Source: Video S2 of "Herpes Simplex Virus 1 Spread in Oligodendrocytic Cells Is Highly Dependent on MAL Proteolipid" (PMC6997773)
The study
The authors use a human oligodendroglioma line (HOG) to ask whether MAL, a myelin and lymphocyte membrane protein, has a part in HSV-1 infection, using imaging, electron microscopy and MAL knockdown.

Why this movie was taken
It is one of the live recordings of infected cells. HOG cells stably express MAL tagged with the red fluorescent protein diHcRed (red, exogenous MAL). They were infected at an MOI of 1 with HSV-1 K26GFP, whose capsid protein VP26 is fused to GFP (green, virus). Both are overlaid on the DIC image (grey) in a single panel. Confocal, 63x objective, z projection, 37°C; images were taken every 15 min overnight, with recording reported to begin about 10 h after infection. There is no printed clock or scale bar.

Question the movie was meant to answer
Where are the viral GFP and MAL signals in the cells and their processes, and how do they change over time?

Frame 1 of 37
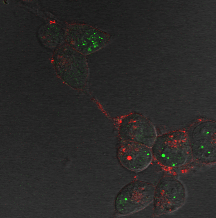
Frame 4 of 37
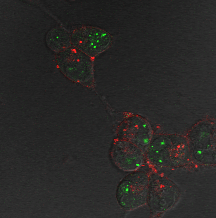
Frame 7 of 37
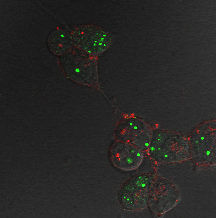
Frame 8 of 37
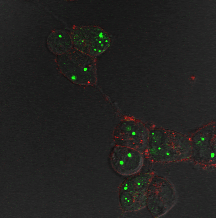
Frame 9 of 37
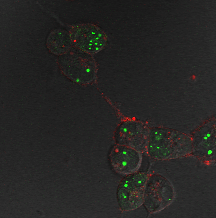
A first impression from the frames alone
Two VP26 patterns: cells with large foci show little surface VP26, cells with dispersed VP26 show more. The frames show two late patterns. The left cell of the lower pair and the upper trio cell fill with fine VP26 specks, and their MAL-lined edges carry specks from about frames 14 and 19. The edge-of-field cell and the lowest trio cell build a few very large foci but show few specks at their edges. GFP-tagged VP26 is known to form nuclear aggregates that can lack capsids. I infer that large foci may trap VP26, so the brightest cells may export the least. Infection stage could also explain the difference, and few cells are in view, one only partly.

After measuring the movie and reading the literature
Large viral-protein clumps do not predict surface specks
Infected cells differ strongly in how much tagged herpes capsid protein shows at their edge, but big bright clumps do not predict it in the 16 cells measured: 4 of 8 clump-rich cells and 2 of 8 clump-poor cells had heavily speckled edges.

What could not be tested comes first: no file here has a nuclear marker, separate z planes, known infection times or a differently tagged virus, so neither trapping in foci nor infection stage can be shown as the cause.

Herpes simplex virus with GFP on its small capsid protein VP26 makes fine green specks and large green foci in these cells. The first reader saw cells with large foci and clean edges, and cells with dispersed specks and speckled edges, and suggested that foci trap VP26.

The contrast holds for all four named cells. In frames 14-24 the left lower-pair cell and upper trio cell had bright pixels over 8.3% and 5.3% of their free edge; the lowest trio cell and the edge-of-field cell had 0.2-0.3%, near the dim control at 0.1%. It lasts to the end.

It does not make two classes. In this movie 1 of 5 focus-rich cells and 1 of 3 focus-poor cells had edges above 5%; in movie S1, 3 of 3 and 1 of 5. Pooled, that is 4 of 8 against 2 of 8, with cut-offs chosen afterwards. S3 is too compressed to test. In S1 cell R, a focus is present from frame 13 and the edge rises from 2% or less to above 9% from frame 23, with the focus still there; cell P behaves alike. This is the coexistence that the first reader named as refuting.

Some results lean the other way. Without the dim cell, late edge specks fall with focus area (rho -0.61, p=0.15, n=7), and the most speckled cell loses focus area late. A partial slowing of export is not excluded.

Edge specks follow fine signal beneath the edge (rho 0.83 and 0.76, 8 cells each). Two cells break this, with much fine signal and few edge specks, and blur may add to it. I therefore hold a difference in dispersed VP26, probably from stage and infection level, at about 60%. The edge-of-field cell is unexplained, but it is cut by the frame.

The source paper shows this field in Figure 4 to follow virus with MAL; the passages, legends and Figures 1-6 that I examined do not analyse foci. The trapping idea is published: Nagel and colleagues report nuclear aggregates with GFP-VP26, often without capsids, and an inverse relation to egress between tagged strains. Left as new is only a small cell-by-cell comparison that does not show it. That foci are nuclear and specks are capsids is inference.

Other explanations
1. Foci trap VP26 so focus-rich cells export less (first reader). About 15% as the main cause. For: B and G; 4 of 5 focus-rich S2 cells below 5%; late rho -0.61 without C (p=0.15, n=7); H and D within-cell trend (p>0.1); strain-level result in PMC3432071. Against: 3 of 3 focus-rich S1 cells speckled; R and P over time; H early; B late. A partial slowing is not excluded.
2. Optical section, focus or partial view. About 15%. For: B's foci vanish for one frame; G truncated; Fig 3 legend says confocal slices, Methods say z projection. Against: A/H against B/G persists over more than 20 frames.
3. Virus deposited from neighbours. About 10%, mainly at contacts (D's pole, I's early edge). For: outside ring of D, H, I is raised. Against: contacts were masked and A's outside ring is near 0%. Not separable from own export without tracking particles.
4. Noise or display saturation: rejected for the named contrast; dim cell C stays at 0.13-0.18%.

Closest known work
Nearest: PMC3432071 (Nagel et al. 2012, opened). GFP-VP26 HSV-1, including the K26GFP virus from P. Desai, makes large nuclear aggregates that often lack capsids; fewer cytoplasmic capsids than with mRFP-VP26; an inverse correlation between aggregate amount and nuclear egress is stated, varying with tag, cell line and stage. Same: virus, foci, trapping idea. Differs: compared between strains in fixed Vero and RPE cells, not between living cells of one field; that virus still exports capsids. Left as new: only a small per-cell comparison (8 cells in each of 2 movies) that does not show the trade-off.
PMC4664988 (opened): review; assemblons as dead-end aggregates, worse with dimerizing tags.
PMC2913958 (opened in part): mutant VP26, capsid aggregation, lower replication.
PMC5977239, PMC12716837, PMC8673650: not opened, seen in searches.

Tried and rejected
Bleaching and background drift (background green steady near 0.3). Five threshold sets: rho of edge specks to focus area -0.25 to 0.48 in frames 14-24; -0.24 or -0.07 with C and -0.61 without C in frames 25-37. Within-cell relation: none significant in 7 cells. Lower-left dying cell left out because its outline is lost. Outlines fail for A and H at frame 28. S3 abandoned for compression blocks. Corrected on review: I had written that P, Q and R are the most speckled S1 cells; focus-poor S (12.8%) exceeds Q (12.0%).

